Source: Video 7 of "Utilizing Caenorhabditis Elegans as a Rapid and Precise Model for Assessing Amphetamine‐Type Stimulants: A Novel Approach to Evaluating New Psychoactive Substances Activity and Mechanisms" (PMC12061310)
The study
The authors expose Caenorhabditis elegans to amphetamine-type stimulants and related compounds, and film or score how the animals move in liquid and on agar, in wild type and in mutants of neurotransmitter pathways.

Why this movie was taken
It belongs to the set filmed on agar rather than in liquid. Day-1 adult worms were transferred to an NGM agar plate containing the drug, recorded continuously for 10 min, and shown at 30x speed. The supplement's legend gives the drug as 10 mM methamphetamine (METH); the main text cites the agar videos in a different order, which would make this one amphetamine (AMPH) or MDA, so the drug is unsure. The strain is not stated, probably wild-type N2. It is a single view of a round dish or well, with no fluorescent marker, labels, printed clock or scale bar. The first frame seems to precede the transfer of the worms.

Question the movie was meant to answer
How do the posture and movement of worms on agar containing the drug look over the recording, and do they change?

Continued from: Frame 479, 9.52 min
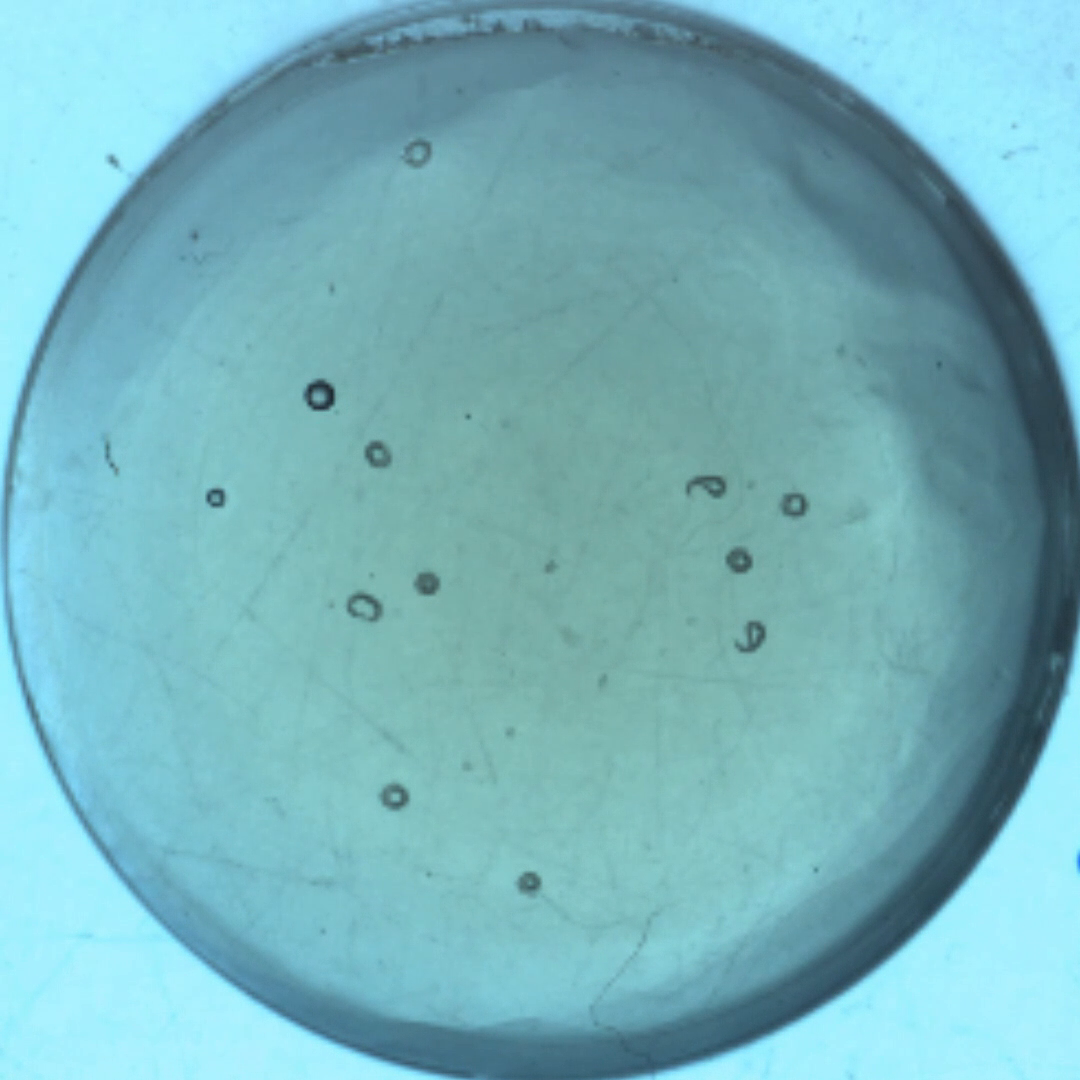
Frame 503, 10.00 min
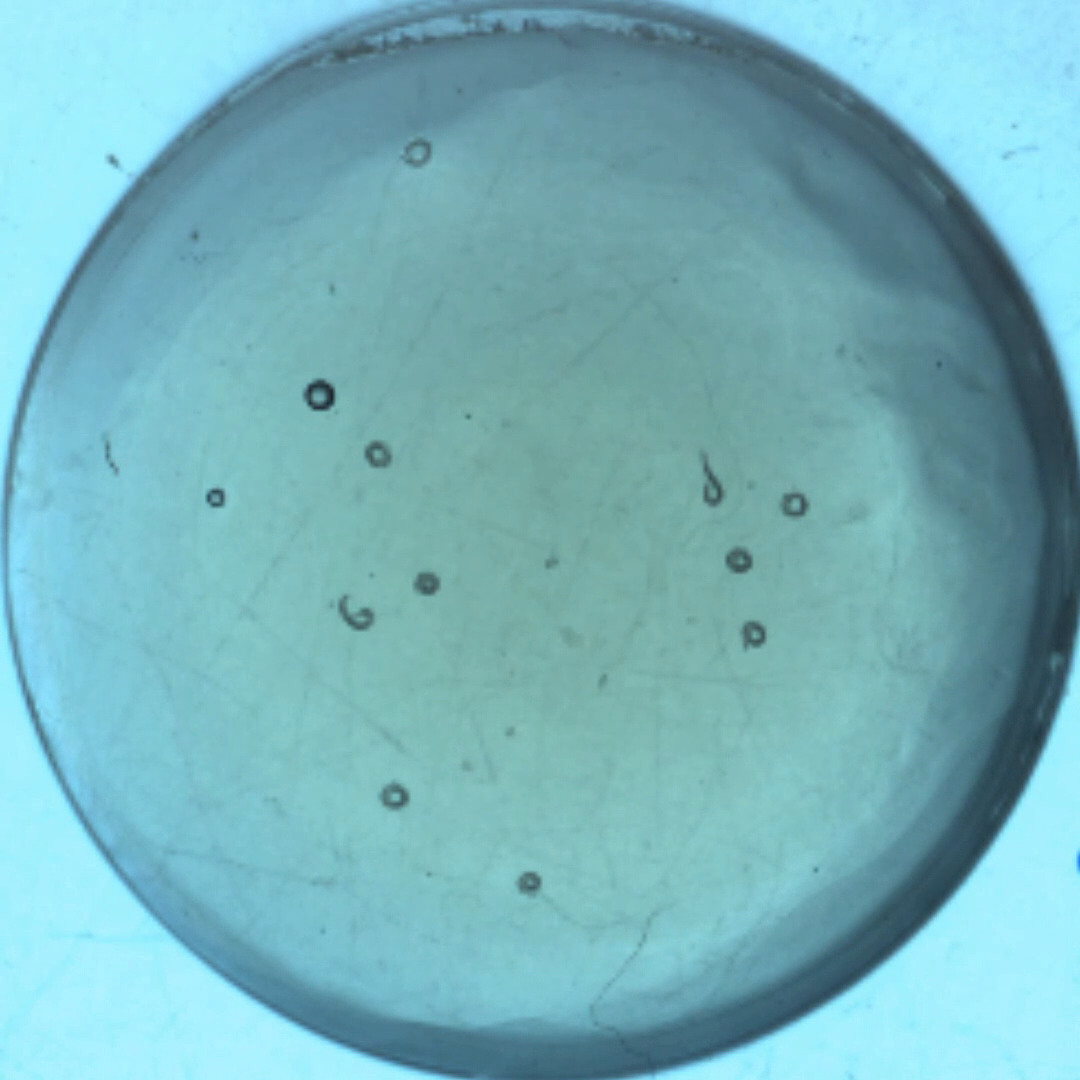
The motor circuits end the recording biased toward one-sided bending: seven adults stay tightly coiled, and the other three reshape without travelling. The upper right-hand adult closes into a ring by 9.60 min, then by 9.68 extends one end from a small loop and holds that teardrop for about 20 s. Part of its body thus unbends while the rest stays wound, again fitting a regional imbalance. The lower-left adult passes through hairpin, loop and C, and by 10.00 bends one end the opposite way, so alternation survives. The lowest right-hand adult winds from hook to near-ring after 9.84.

The probable larva uncurls into a wavy line by 9.84, then contracts again by 9.92; its recovery too is brief.

Over ten minutes, most adults went from alternating bends, some with real crawling, to coils that can open but rarely stay open. Drug-altered amine signalling onto motor circuits is a plausible cause, but this movie cannot identify the receptor or exclude handling without an untreated control.

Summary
A crawling *C. elegans* alternates dorsal and ventral muscle contraction and passes each bend along the body; motor neurons, tuned by amines such as dopamine and tyramine, set this balance. Ten adults were placed on the drugged agar, one at a time, between about 0.16 and 3.1 min. Most arrivals bent both ways within seconds, and a few, such as the second, fourth and seventh, crawled about two-thirds to one body length. One-sided bending then took over by several routes. The third and seventh closed into rings about 12–17 s after transfer. The sixth rolled up slowly from one end over some 3 min. The first, hooked and stalled for nearly 2 min, became active again and from about 3.9 min circled round its own curve, once every 70 s or so; the third circled faster around 4.4–5.3 min. Tight coils rose from three at 4.42 min to six at 5.70, stayed near six through 8.25, and reached seven by 9.52 and 10.00. Some coils opened into loops and S shapes and rewound, while others stayed shut for minutes. Muscle and bending waves thus persist in at least some animals, so unstable, biased motor drive is more likely than permanent contracture. No adult regained sustained crawling.

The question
Posture and movement do change. Newly placed worms are extended or S-shaped, as at 2.23 min, when other adults are already hooked, ringed or partly coiled. By 4.42 min all ten favour bending to one side, and by 10.00 min seven are tight coils while three keep hooked, teardrop or near-ring shapes. Net travel is lost early, but reshaping and circling continue. The movie answers the descriptive question clearly and only partly answers whether the drug is responsible. In the set's companion agar movies, transferred by the same kind of pick, most worms also end as tight rings with MDMA, but only about one or two do with AMPH or MDA, where more stay extended. Coiling therefore varies with the compound, which makes handling alone unlikely. There is still no untreated plate, arrivals are staggered, the drug's identity is unsure, and a water film could contribute. It identifies no receptor or pathway.

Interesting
1. Onset can be very fast. Rings closed within about 12–17 s in two worms (1.31 and 2.41–2.49 min). In other work, 30 mM tyramine on agar takes about 77 s to half-stop heads and 149 s to half-stop bodies (PMC3614513). Exposed sensory neurons may contribute here. Confidence is low. Compare drug-free agar and cilia mutants such as *osm-6*, with one time-stamped transfer per worm.

2. Lost travel is not always lost propulsion. Two adults turned steadily in place, and another unwound, bent both ways and recoiled (7.5–9.42 min). I am confident of the behaviour, less so of the cause. Reduced GABA release onto ventral muscle through the tyramine receptor SER-2, which deepens turns in other work (PMC3614513), is a candidate. Image muscle calcium while scoring the ventral side, and test *ser-2*, *dop-3* and *dat-1* mutants.

3. Tiny carried-over animals differ. One probable larva repeatedly contracted and reopened (2.55, 5.28, 9.84–9.92 min), while another crawled away for over a minute (about 2.6–3.9 min), leaving a track. If both are larvae, the agar permits crawling and sensitivity varies, perhaps with stage or drug entry. Confidence is low, given two tiny animals. Repeat with staged larvae at higher magnification, with and without drug.

